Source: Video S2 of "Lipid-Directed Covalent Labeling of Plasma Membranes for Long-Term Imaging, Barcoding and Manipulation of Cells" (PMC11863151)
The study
The authors design fluorescent dyes called MemGraft, meant to attach covalently to proteins at the cell plasma membrane. Each dye is a cyanine (Cy3 or Cy5) carrying a low-affinity membrane anchor and a reactive group. They test them on cultured cells, mainly the human U87 line.

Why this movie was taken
It is part of the tests of cell tracking in two colours. Two populations of U87 cells were stained separately, one with MemGraft-Cy3 (green) and one with MemGraft-Cy5 (red), and then seeded together. Colour therefore reports which dye, and so which starting population. The paper's video microscopy was done on live cells with a 40x oil objective and a camera, with temperature and CO2 control. Single panel, both channels merged. The printed clock runs from 0 to 60 min over 61 frames, so about 1 min per frame. Time between seeding and the first frame is not stated for this movie. Scale bar 50 µm.

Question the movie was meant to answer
How do the two labelled populations move and behave when cultured together, and what happens to each dye's signal during an hour of imaging?

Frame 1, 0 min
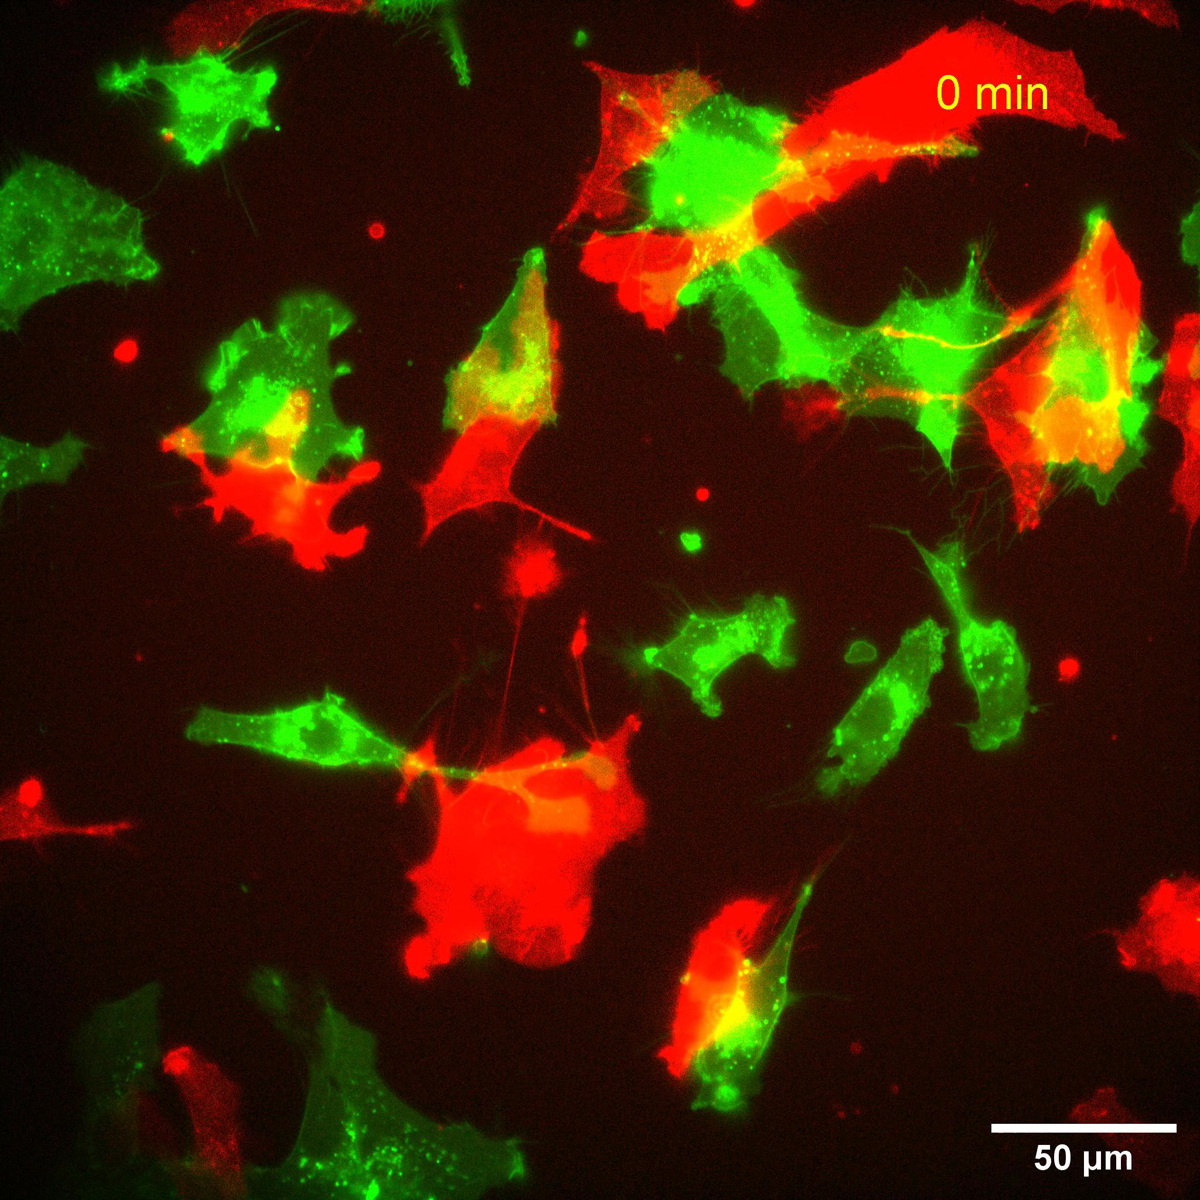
U87 cells, from a human glioblastoma line, crawl by pushing out actin-driven lamellipodia and filopodia, gripping the substrate through adhesions and pulling the rear forward. MemGraft is designed to bind plasma-membrane proteins covalently, so its signal should follow those proteins as they spread over protrusions, enter endosomes or stay in membrane left behind. The experiment asks whether the Cy3 and Cy5 populations keep their identities while they move and touch, and how each signal lasts.

The cells have already attached, spread and polarised, so they have probably had hours to settle since seeding. Both dyes outline fine protrusions, as expected of a surface label. Many Cy3 cells also hold bright puncta, often clustered around a darker nucleus, probably labelled membrane already endocytosed; the Cy5 signal is too saturated in several cells to judge this.

The populations mix freely. One Cy3 cell sends a long process across a broad Cy5 cell, where it branches into flattened ends. The mixed signal there follows the process's shape, which favours overlapping cells over dye exchange. Thin threads join that Cy5 cell to small labelled bodies, perhaps retraction fibres with membrane remnants or slender protrusions; movement should help distinguish them.

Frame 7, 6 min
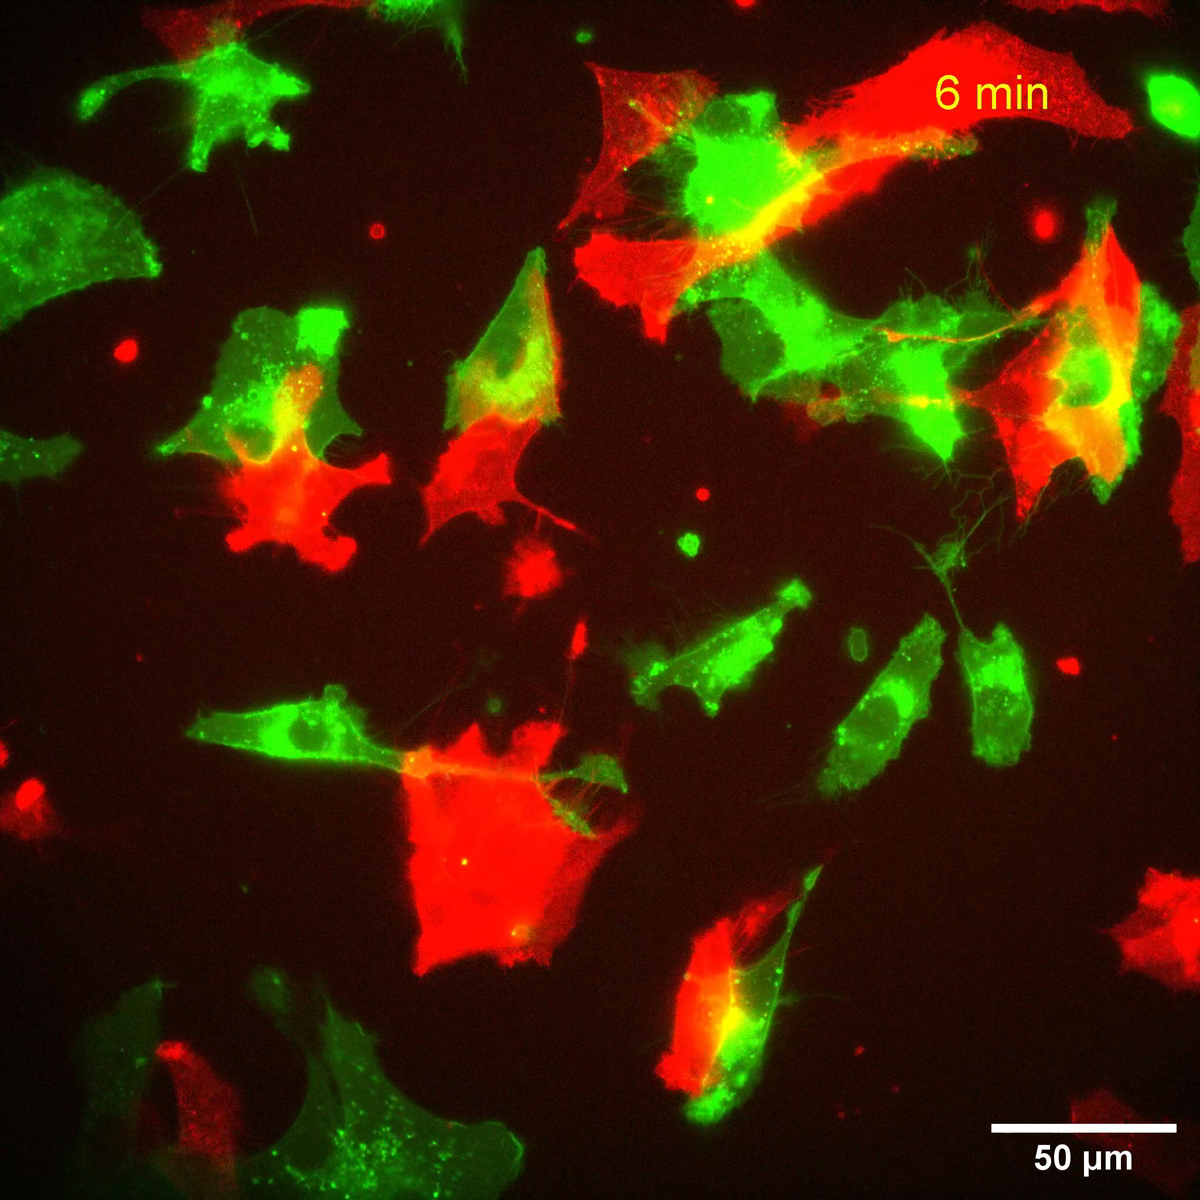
The broad Cy5 cell is pulling in one side, and this supports overlap rather than dye exchange: as its corner withdraws, mostly from 3 min on, the branched ends of the Cy3 process emerge with nearly pure Cy3 signal. Contractile actomyosin and adhesion release probably drive the retreat, while small lobes still form along the cell's upper edge.

Its threads now look more like retraction fibres: one fades from view around 3 min and the other thins, while their terminal bodies stay put, presumably stuck to the substrate. A Cy3 cell to its right likewise draws its tail into a thin, still attached thread as its body shifts a few micrometres away; the thread passes a branched labelled patch that was already there at 0 min. Another Cy3 cell near the top advances about 8 µm, stretching a long process behind it.

Small Cy3-positive spots lie over the Cy5 cell; they could be captured membrane fragments or debris above or below it. Neither population loses its identity. Cy5 is already slightly weaker, by about 7–14% in small isolated bodies, whereas Cy3 holds.

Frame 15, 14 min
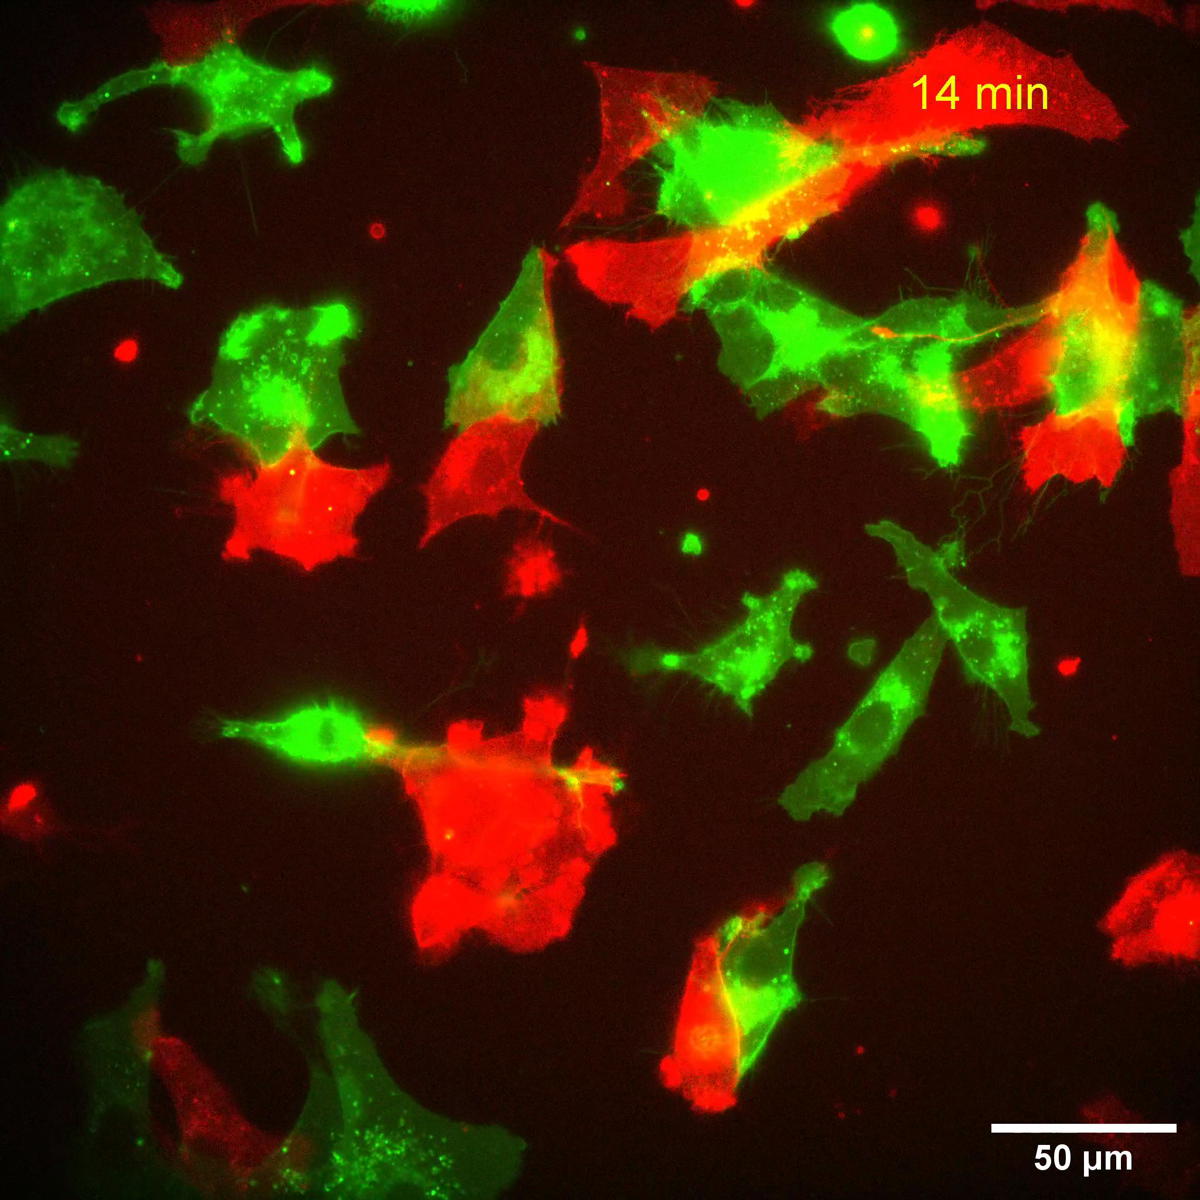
The broad Cy5 cell stops retreating and spreads again. Its side keeps hollowing until about 9–10 min, then new lobes, probably driven by actin assembly, push out and cover the branched end of the Cy3 process by 13–14 min. That end emerged with Cy3 signal and is now covered again, so its mixed signal comes and goes with cell overlap, as expected if the dyes stay on their own cells. In the pair to the upper left, the Cy5 tongue lying over the Cy3 cell also withdraws, leaving little visible Cy5 signal.

The Cy3 cell that had drawn out its tail reverses: from about 8–9 min it widens back along the thread and reaches past it by 14 min, so the thread was probably a still-anchored tail that guided re-spreading.

The rounded Cy3 cell that travels nearly 90 µm across a Cy5 cell is probably unattached and drifting: a round Cy5 body moves the same way, and both pause at about 9–11 min and speed up together afterwards, as a moving medium would cause. Cy3 holds, but small isolated Cy5 bodies have lost about a fifth to a quarter of their signal, which suggests bleaching.

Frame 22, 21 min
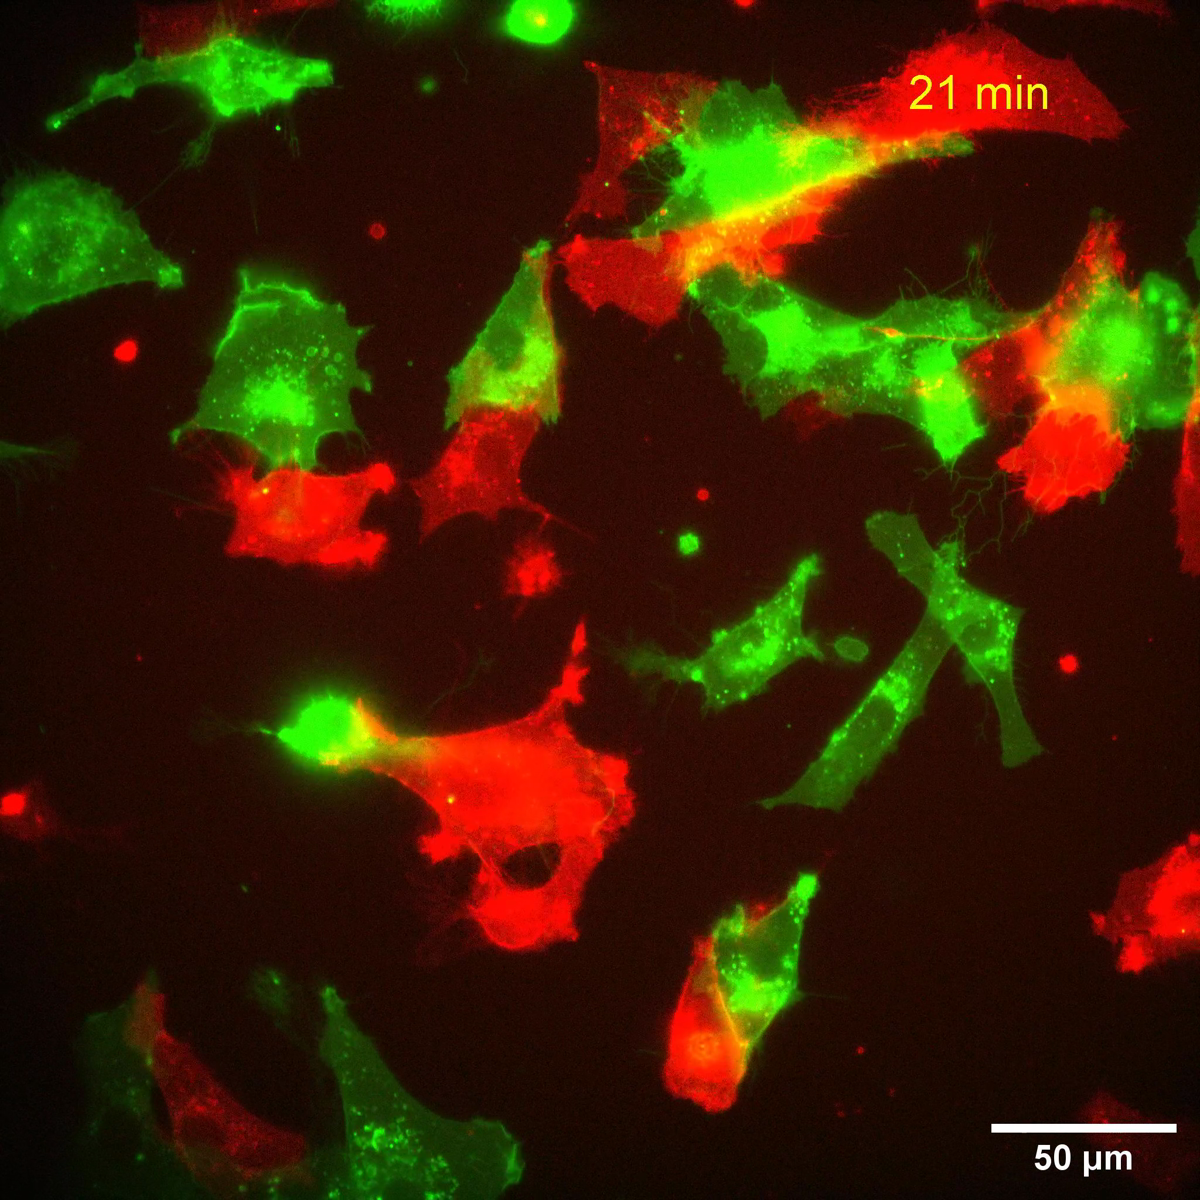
The Cy3 cell joined to the broad Cy5 cell loses its far hold and rounds up. Its branched end is clear until 15 min but gone at 16 min, and the body then becomes compact and brighter as its opposite tail shortens. Sudden adhesion release and recoil under actomyosin tension is the likeliest cause; the rounding could precede mitosis or detachment.

At the right edge, a bright Cy5 cell also lets go: from about 16 to 21 min it draws its upper part nearly 40 µm off the Cy3 cell it overlapped and gathers below it. Cy5 signal over that Cy3 cell falls by more than half while Cy3 stays the same, so the mixed signal there was mainly overlap, not exchange. A second Cy5 cell, full of puncta that are probably endosomes, is revealed beside it.

The broad Cy5 cell is pulled in several directions: its lower sheet opens into a gap bridged by fibres, while an upper lobe grows along its old thread and reaches the anchored terminal body by 21 min. This supports the idea that such threads guide re-spreading.

In the upper-left pair, the Cy3 cell flattens its folded edge into a broad lamella; the ring-shaped vesicles it has held for several minutes are probably macropinosomes carrying labelled membrane inward. Small isolated Cy5 bodies have lost about a third of their signal; Cy3 has hardly changed.

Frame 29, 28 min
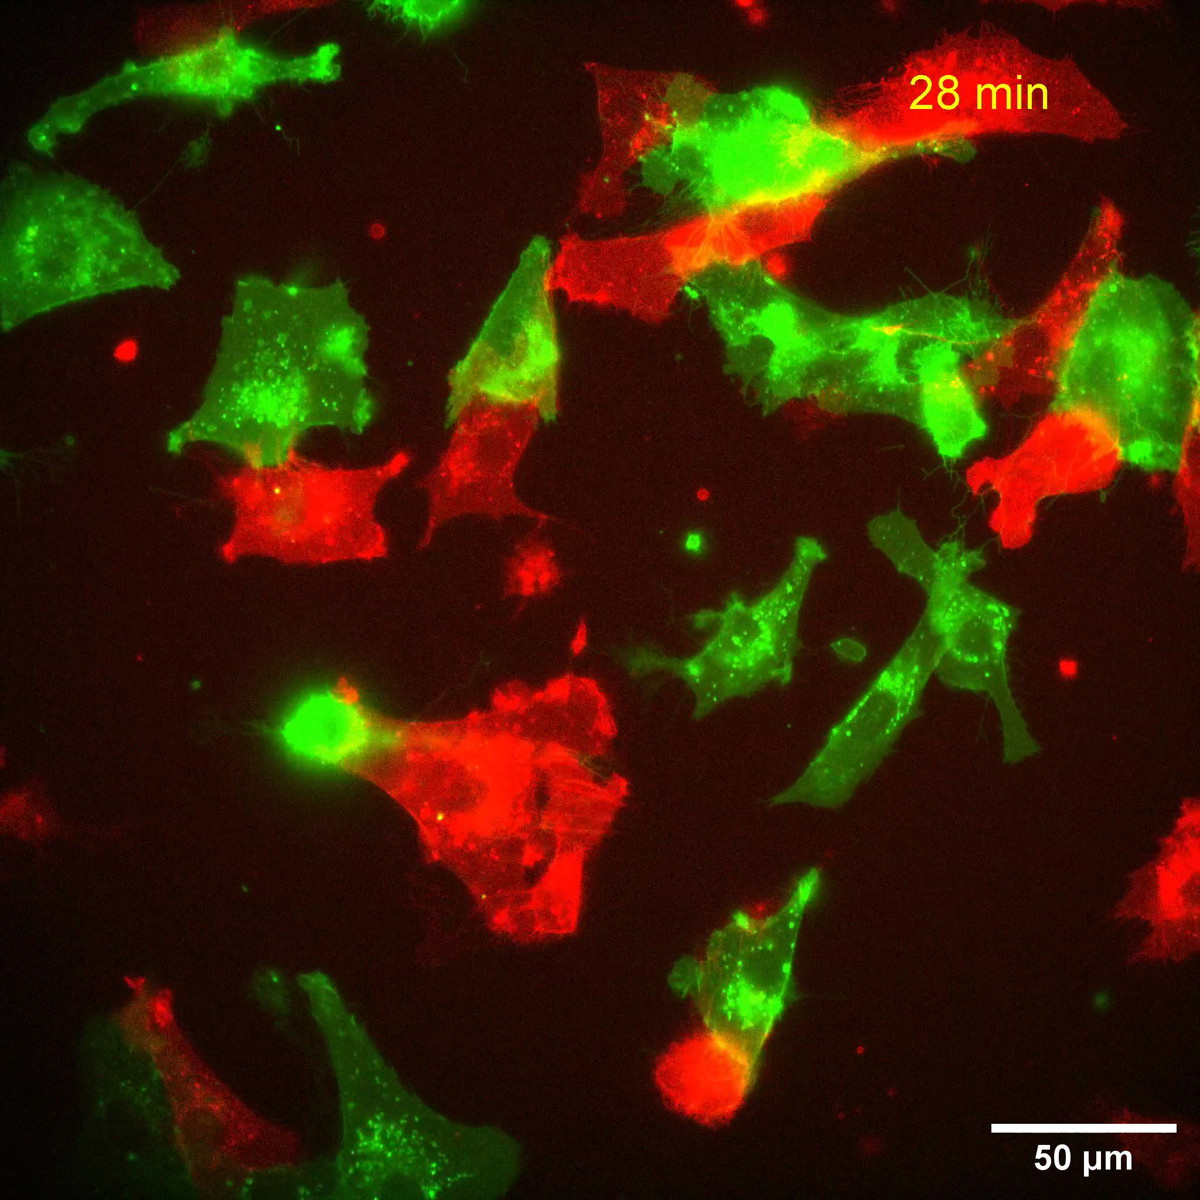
The Cy5 cell in the lower pair abruptly lets go of its long side contact. It lies stretched along its Cy3 partner until 22 min, retracts at 23 min and stays compact afterwards. Shortening within about a minute suggests adhesion failure and actomyosin recoil. The uncovered Cy3 flank shows mainly Cy3, apart from thin Cy5 strands, and later pushes out a small lobe, so the mixed signal there again came mostly from overlap.

The broad Cy5 cell repairs its sheet: lamellae advance across the gap, mainly from the lower left, and reduce it to a slit, with residual fibres probably serving as guides. Its upper lobe did not keep its new hold: it parts from the anchored terminal body by 23 min, then fans out sideways. The attached Cy3 cell stays round without a furrow, so mitosis remains unproven.

In the upper-left Cy3 cell, edge ruffles fold up at 22–24 min, and new rings, the largest 3–4 µm across, appear where they collapsed and lie nearer the cell centre by 26–27 min. This is what macropinocytosis would produce; in macrophages, most macropinosomes form when neighbouring ruffles collide (PMC8355319). Older rings meanwhile become smaller or vanish. Small isolated Cy5 bodies have lost about 40–50% of their signal; Cy3 only slightly.

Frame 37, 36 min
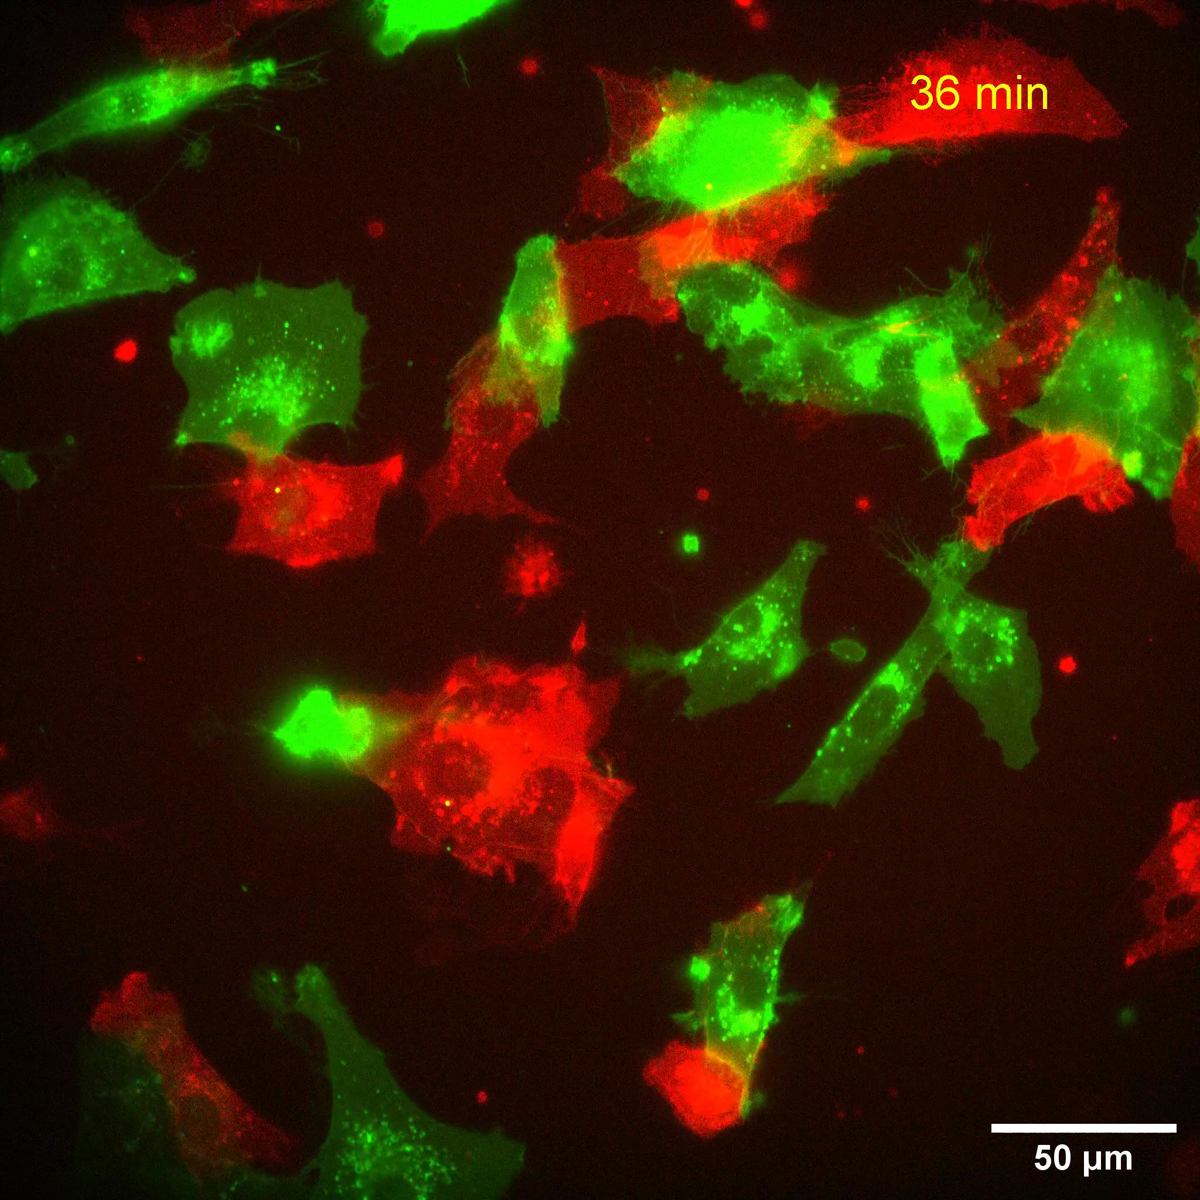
The broad Cy5 cell trades one front for another. Its lower-left sheet pulls back between 29 and 31 min, leaving fine retraction fibres and a faint labelled patch, probably membrane still stuck to the substrate. Small lobes regrow there from about 33 min. Meanwhile the slit closes, and an upper ruffle flattens into a wider lamella whose corner again approaches the anchored terminal body. Competing actin-driven fronts and shifting adhesion would explain this reshaping without net travel.

Its Cy3 neighbour stays compact, then becomes lobed by 36 min without dividing, which weakens the mitosis idea and hints at renewed protrusion.

In the upper-left pair, the Cy3 cell pushes a rounded lobe from its left side by 31 min; a bright patch of folds or vesicles remains behind the new edge. In the crossed Cy3 pair, one arm shrinks to fibres while the opposite tail broadens.

Cy5 puncta, probably endocytosed membrane, can now be read around the nucleus of the broad Cy5 cell, helped by its dimmer sheet; dimmer Cy5 cells showed such puncta earlier. Small isolated Cy5 bodies have lost about half their signal, while Cy3 over the whole field is down only some 7%. The Cy5 bodies are not active cells, so bleaching is the likeliest cause.

